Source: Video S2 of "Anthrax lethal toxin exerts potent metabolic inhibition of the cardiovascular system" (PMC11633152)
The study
The authors isolate primary cardiomyocytes (heart muscle cells) from 1- to 3-day-old newborn mice, grow them on collagen-coated plates, and compare cells left untreated with cells given anthrax lethal toxin (protective antigen plus lethal factor, 1 µg/mL each) for 24 h. They record contraction and measure cell death and energy metabolism.

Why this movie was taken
It is one of three recordings (Videos S1 to S3) of control cells without toxin; Videos S4 to S6 show toxin-treated cells. No fluorescent marker is mentioned; the image is greyscale. The file appears to be a tablet screen recording from a microscope app (the label "ECHO Pro" is visible). The first and last frames show the tablet's control panel over a blurred, darkened view; these overlays, and the round white on-screen button at left, are not part of the sample. One view, no panels. Frame interval, magnification and scale are not given.

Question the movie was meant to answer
What contraction activity, if any, do untreated cardiomyocytes show, and what are its rate and rhythm?

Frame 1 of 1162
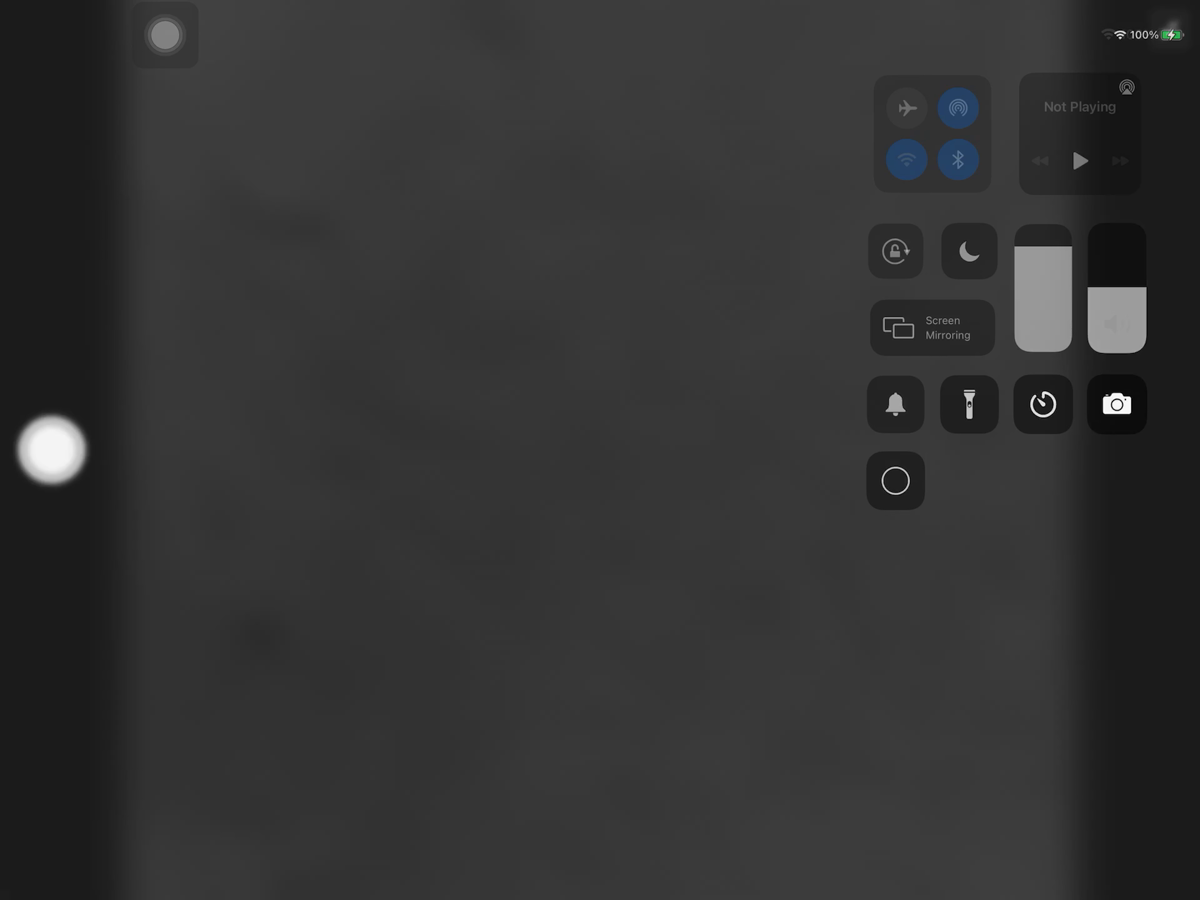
The culture holds heart muscle cells from newborn mice, attached to collagen and left untreated, so they set the baseline for the toxin-treated cells. From other work, many neonatal cardiomyocytes beat without nerves or pacing: the membrane drifts to threshold and fires, L-type channels admit calcium, and that calcium opens ryanodine receptors, releasing much more from the sarcoplasmic reticulum. Calcium binding to troponin lets myosin pull on actin and the cell shortens; SERCA and the sodium-calcium exchanger then clear the calcium and it relaxes. Gap junctions can pass the impulse to neighbours, so a connected sheet may beat as one, while isolated cells keep their own rhythm. Each cycle costs ATP, mostly mitochondrial, which ties beating to the energy metabolism measured in the study. In treated cultures, protective antigen carries lethal factor into the cytosol, where this protease cuts MAPK kinases; here those pathways should be intact.

The movie asks whether these control cells contract, and how fast and how regularly. Their present state cannot be read: the tablet's overlay blurs the culture to faint darker patches, which are probably cells or clusters but show no borders, and one still cannot reveal beating. Without a frame interval, any rate will be relative to frame count.

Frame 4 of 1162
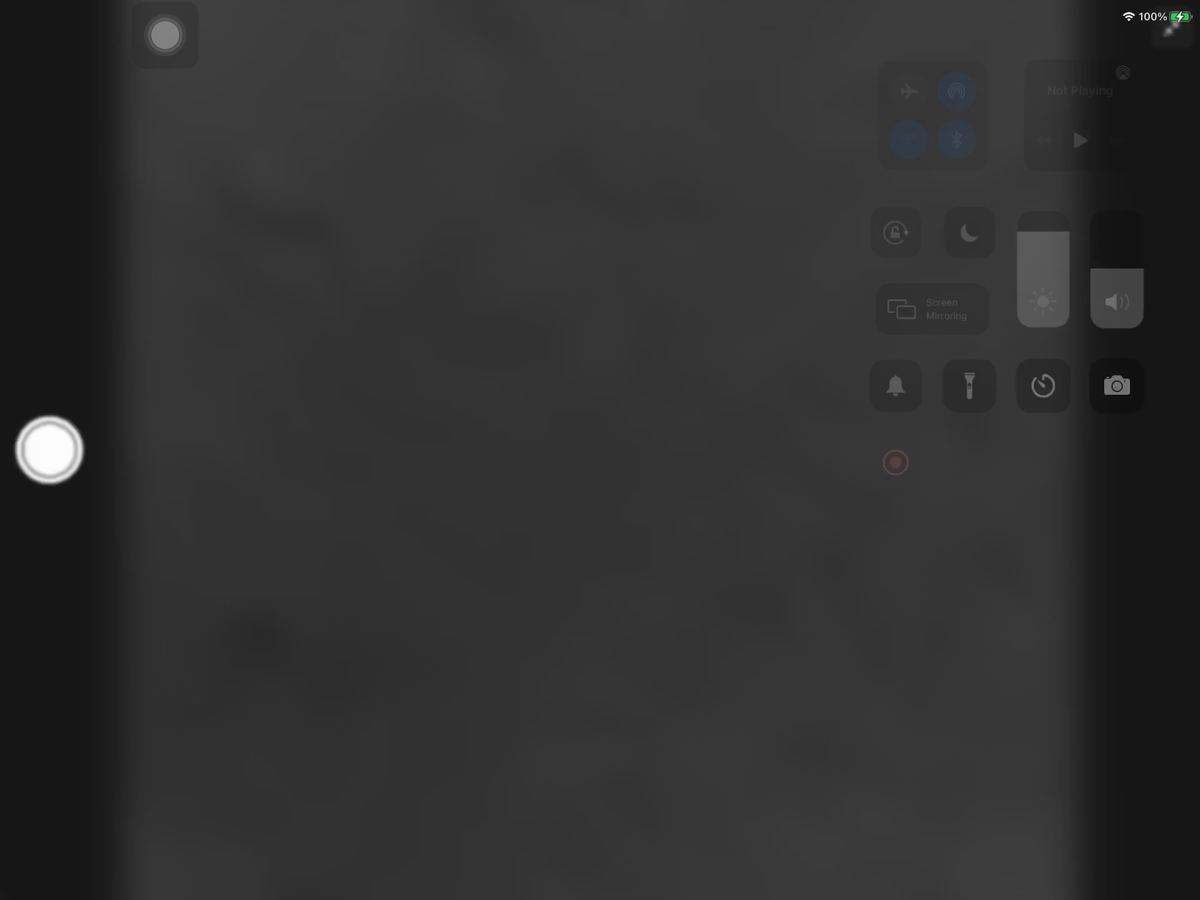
The heart muscle cells show no readable change over these three frames, so whether they are contracting or resting is still open. The faint dark patches that probably mark cells or clusters keep their places, and their slight gain in contrast comes from the tablet overlay clearing, not from cells thickening as they shorten.

This stillness does not argue against beating. Neonatal cardiomyocytes in culture typically move their edges by only a few micrometres per beat, which this blur would hide, and so few frames could also fall within the pause between beats, while the membrane drifts back toward threshold. The baseline rhythm can be judged only once cell borders come into view.

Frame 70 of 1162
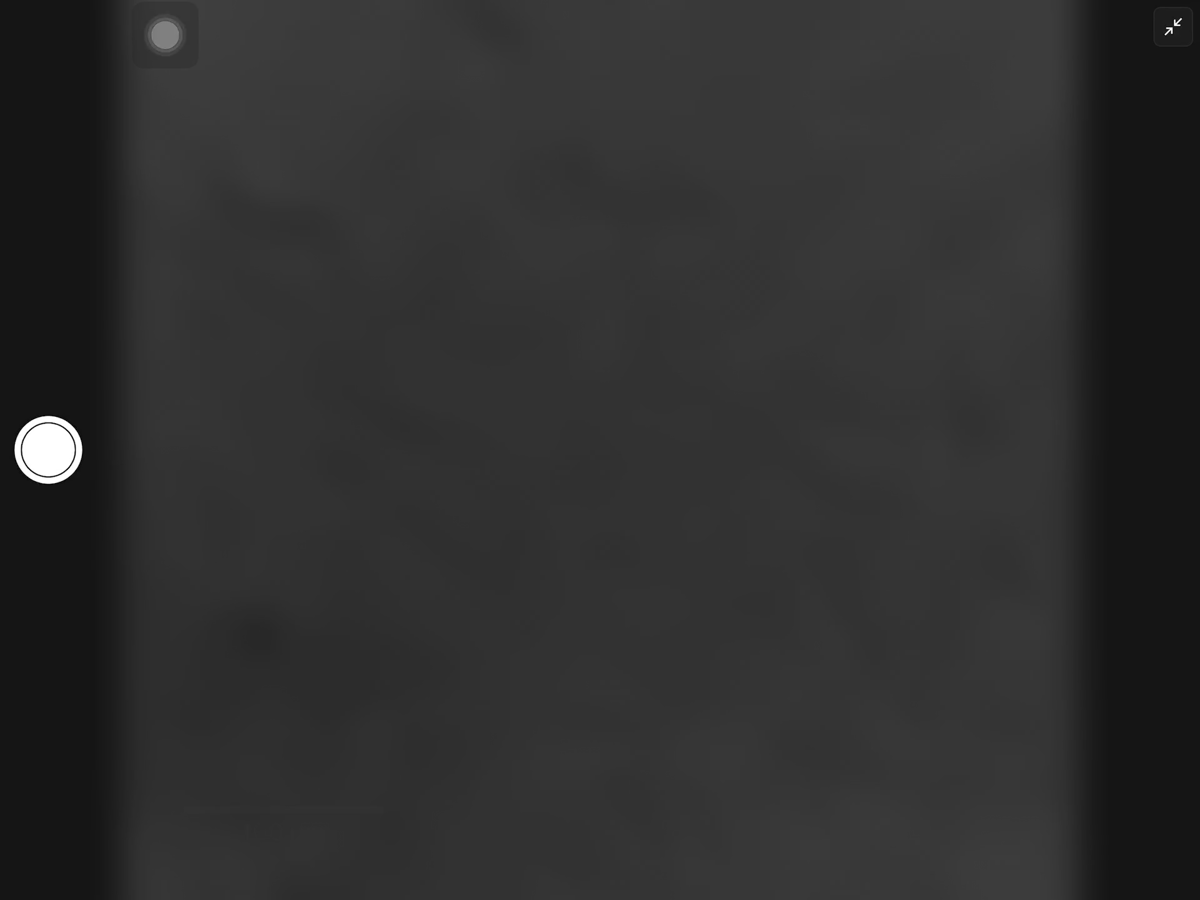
The heart muscle cells cannot be followed here, because the tablet is almost certainly showing a held, blurred picture of the culture rather than the live view. From about frame 21 to 57 the patches that probably mark cells or clusters do not change at all, not even by the small flicker a live camera would add, and their lack of movement therefore says nothing about whether the cells are resting or beating.

For the same reason, neither detachment nor a strong, sheet-wide pull can be excluded for this stretch. In other work, mouse primary cardiomyocytes on collagen begin to beat spontaneously within days of plating (PMC8178324), with integrin adhesions holding the cell while its myofibrils shorten. If these cells do the same, membrane firing, calcium release and cross-bridge cycling are going on unseen. Their baseline rhythm can be read only once live images return.

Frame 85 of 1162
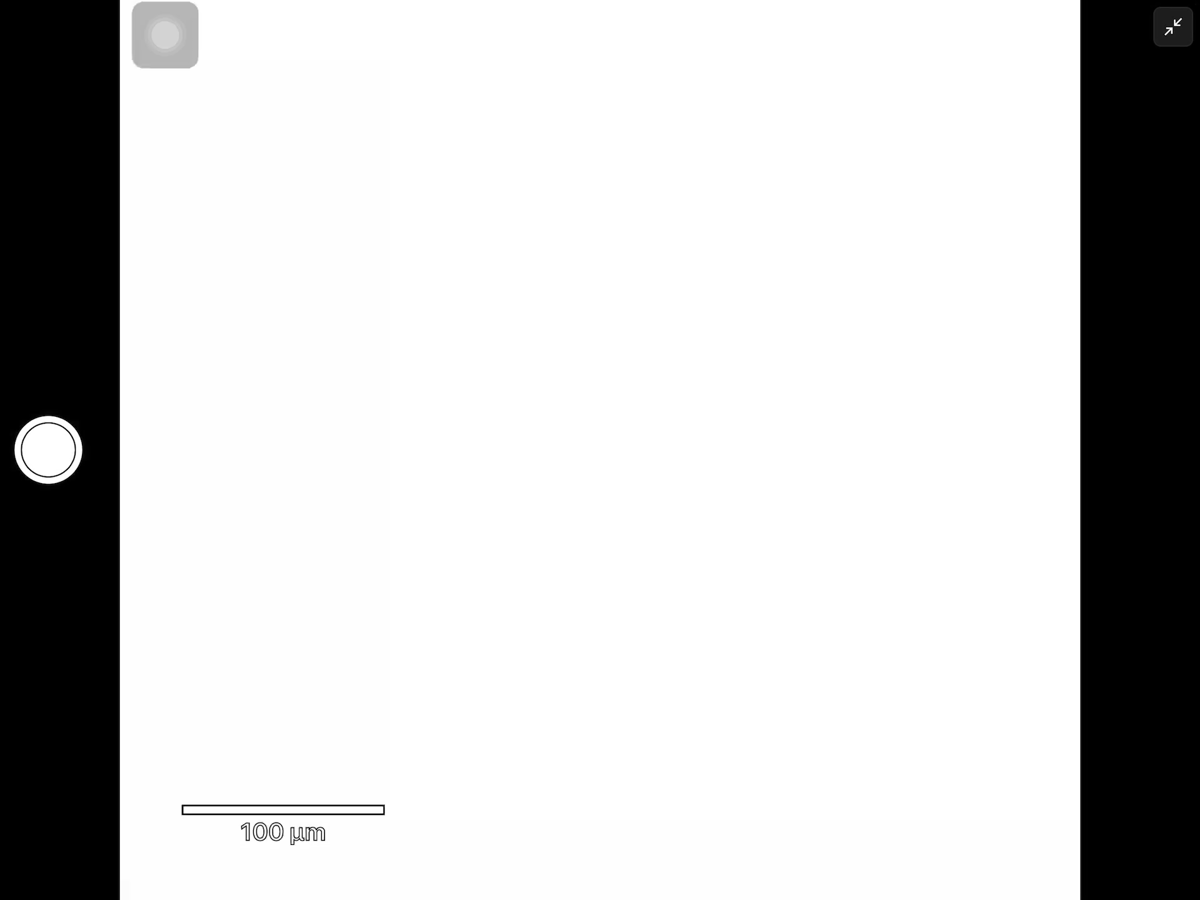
The culture is now visible as a nearly continuous layer of thin, spread cells with raised, granular clumps linked by tapered processes. The spread cells are probably a mix of cardiomyocytes and cardiac fibroblasts, which commonly survive neonatal heart isolation, but no marker separates them. The clumps may be cardiomyocytes packed closely enough to couple through gap junctions.

No beat can be followed yet. The layer that first sharpens is still a held picture, since nothing in it moves while it brightens. One live view follows a black frame, and in it every clump, the flat cells and the dark compact body, probably debris or a dead cell, sit about 10 µm from their earlier places by the 100 µm bar. All parts shift by the same amount in the same direction. Contracting cells would pull neighbours toward separate centres, so the dish or the field of view has moved, not the tissue.

The black and then white fields are exposure changes, not a response of the cells. One correction: the darkest patch in the blur was this body, so darkness there did not reliably mark living cells.

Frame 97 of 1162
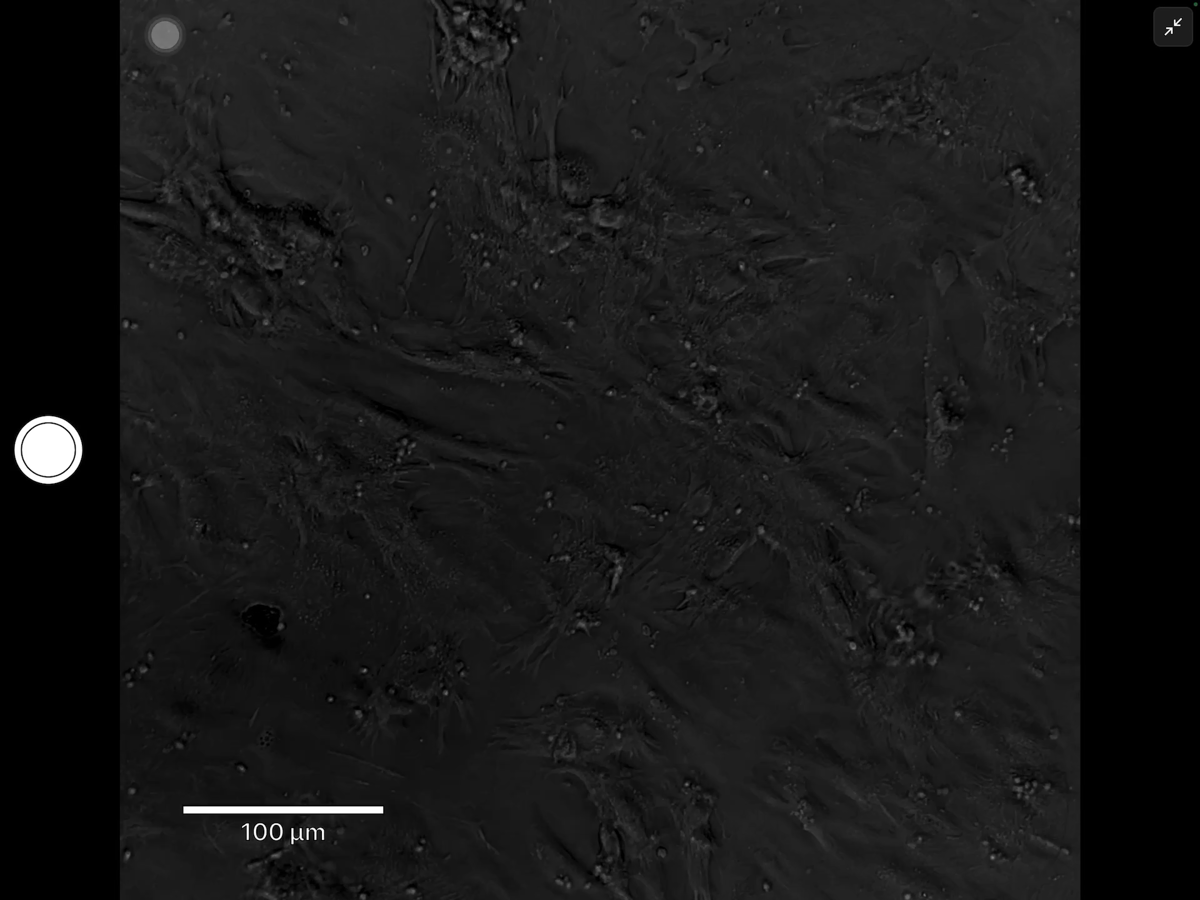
The heart muscle cells are relaxing together. When the layer returns after the white frames, the left clump, the cells beneath the long straight process, the granular group toward the dark body and the upper-right clump are all in one strained form, different from the form in the single live view before the white field. Over the next eight frames they all move back toward that earlier form. A contraction therefore probably began behind the white field. As SERCA and the sodium-calcium exchanger clear calcium, cross-bridges detach and stretched neighbours and adhesions can pull the shortened cells out again; these steps are known from other work and are not reported here.

The whole layer also glides back by about 3 µm, flat cells and dark body included. Such a uniform slide is the dish or field settling, and it masks the smaller cell movement until it is subtracted. The dimming affects the whole field, so it is exposure, not cells thinning. Some broad, flat cells show fine parallel lines, possibly stress fibres of cardiac fibroblasts, which would anchor the layer without beating themselves.

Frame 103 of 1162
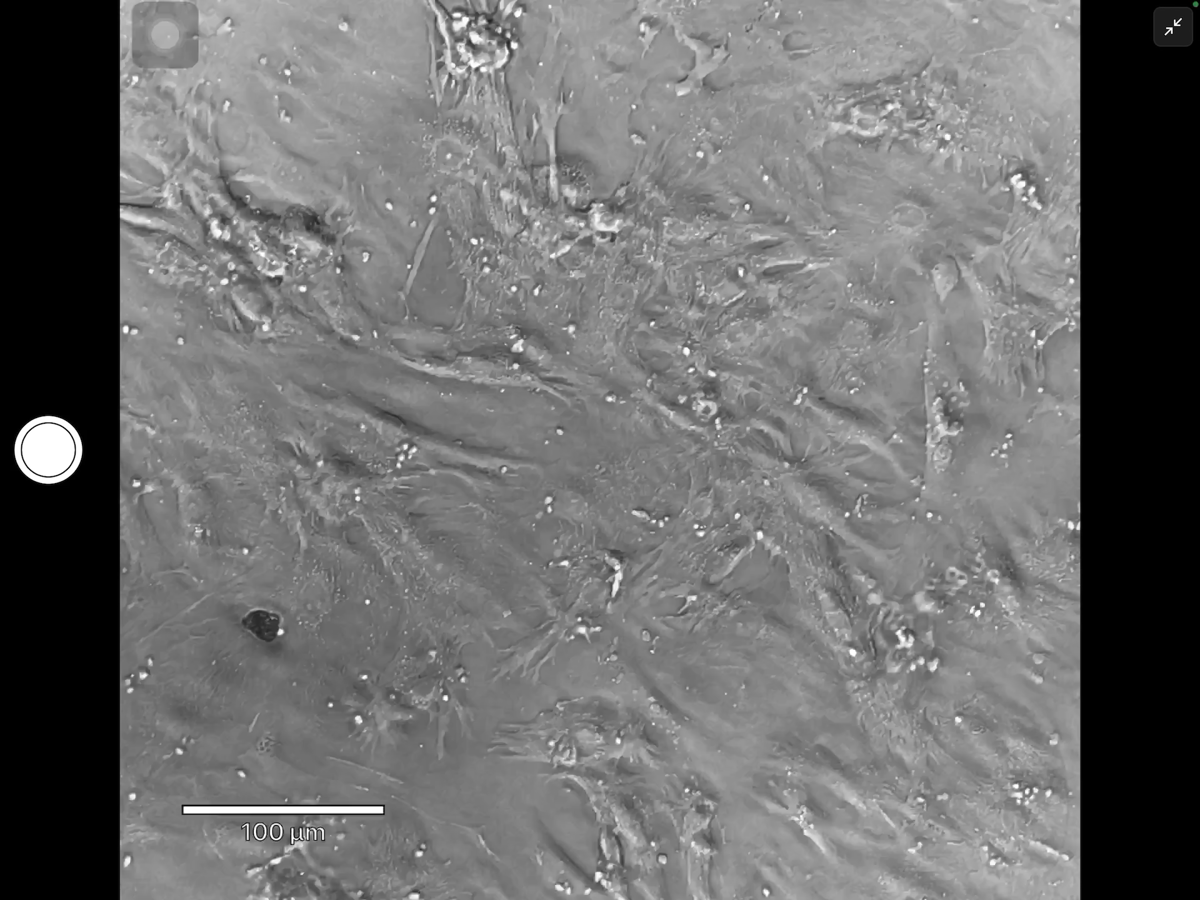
The heart muscle cells finish relaxing and reach their resting form. Once the layer's continuing uniform slide, about 2.7 µm over these six frames, is discounted, the left clump, the cells beneath the straight process and the upper-right clump all complete the movement that was under way. That is the start of diastole, when cytosolic calcium is low and few cross-bridges pull. The abrupt rise in exposure is not a cell response.

The restored contrast shows the architecture a beat has to work against. Very broad, flat cells fill the spaces between the clumps, and one has a pale oval outline, probably its nucleus, amid fine lines running through its thin cytoplasm. That form suits a cardiac fibroblast or a well-spread cardiomyocyte; sarcomere striations, which would decide it, are not resolved. If the clumps hold the cardiomyocytes, their pull should reach these neighbours through adhesions and tug repeatedly on the thin processes. The dark body's compact, sharply bounded form still fits debris or a dead cell.

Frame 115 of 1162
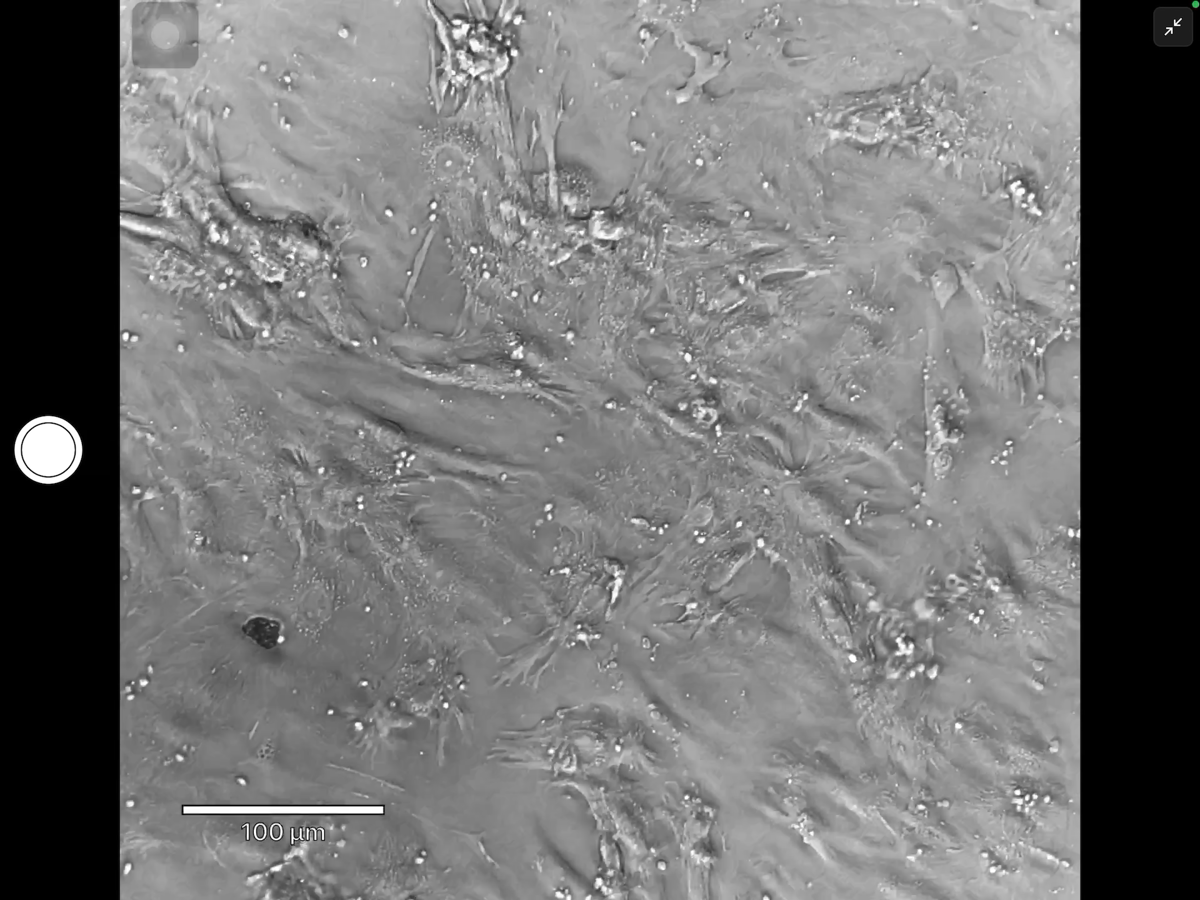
The heart muscle cells contract. After a few more resting frames, the left clump, the cells beneath the straight process, the granular group, the upper-right clump and the clumps farther from them change form together around frame 112, and by the end of the interval all are shortened. Calcium released from the sarcoplasmic reticulum, binding troponin and letting myosin pull, is the known cause of so quick a stroke. That widely separated clumps start within a frame or so of each other suggests one impulse passed through gap junctions, although a single beat could be coincidence.

The layer as a whole also slides about 3.6 µm in one direction and slows to a near stop. The dark body and flat cells move with it, so this is the dish or field settling; the beat is the extra movement, about 1 µm or less in most clumps, that does not share this direction. The flat cells and the slender cell do not shorten, so the force is taken up close to the clumps.

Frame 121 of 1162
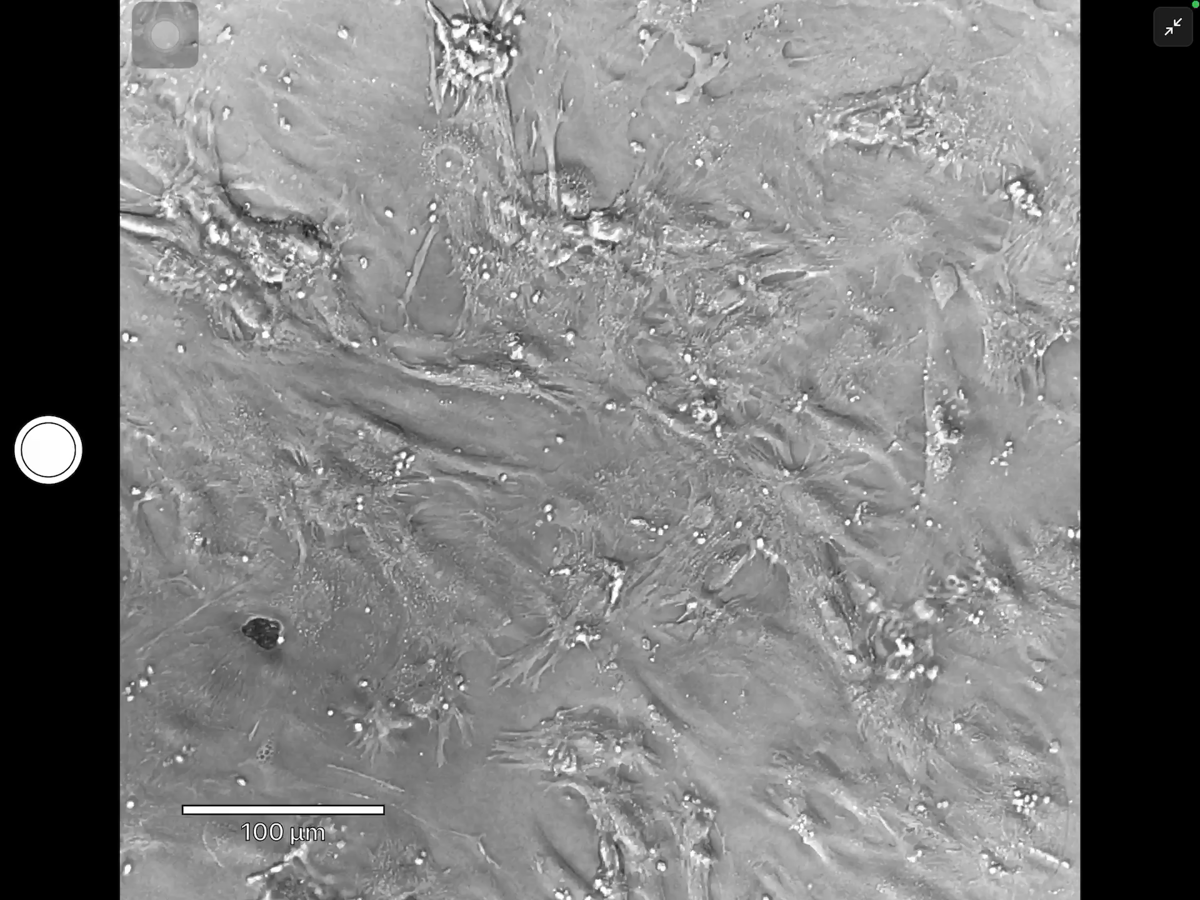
The heart muscle cells stay contracted. The clumps that shortened just before reach their fullest change around frames 117 to 119 and hold it, with only the first hint of release by the end. Holding for several frames fits systole, when calcium remains high enough for myosin heads to keep re-attaching after each stroke.

The layer's uniform slide has nearly stopped, adding only about 0.4 µm, and the teardrop-shaped cell and dark body hold their new places. The contrast between steady neighbours and shortened clumps shows that the strain is local and does not come from the dish.

Fine detail sharpens across the layer at the same moment, so single granules or nuclear outlines appearing now should not be read as contraction. The sharper view shows granules gathered around several pale nuclei, probably organelles or lipid droplets in the thicker cell centres. Sarcomere striations remain unresolved, so cardiomyocytes are identified here by their movement rather than their structure.

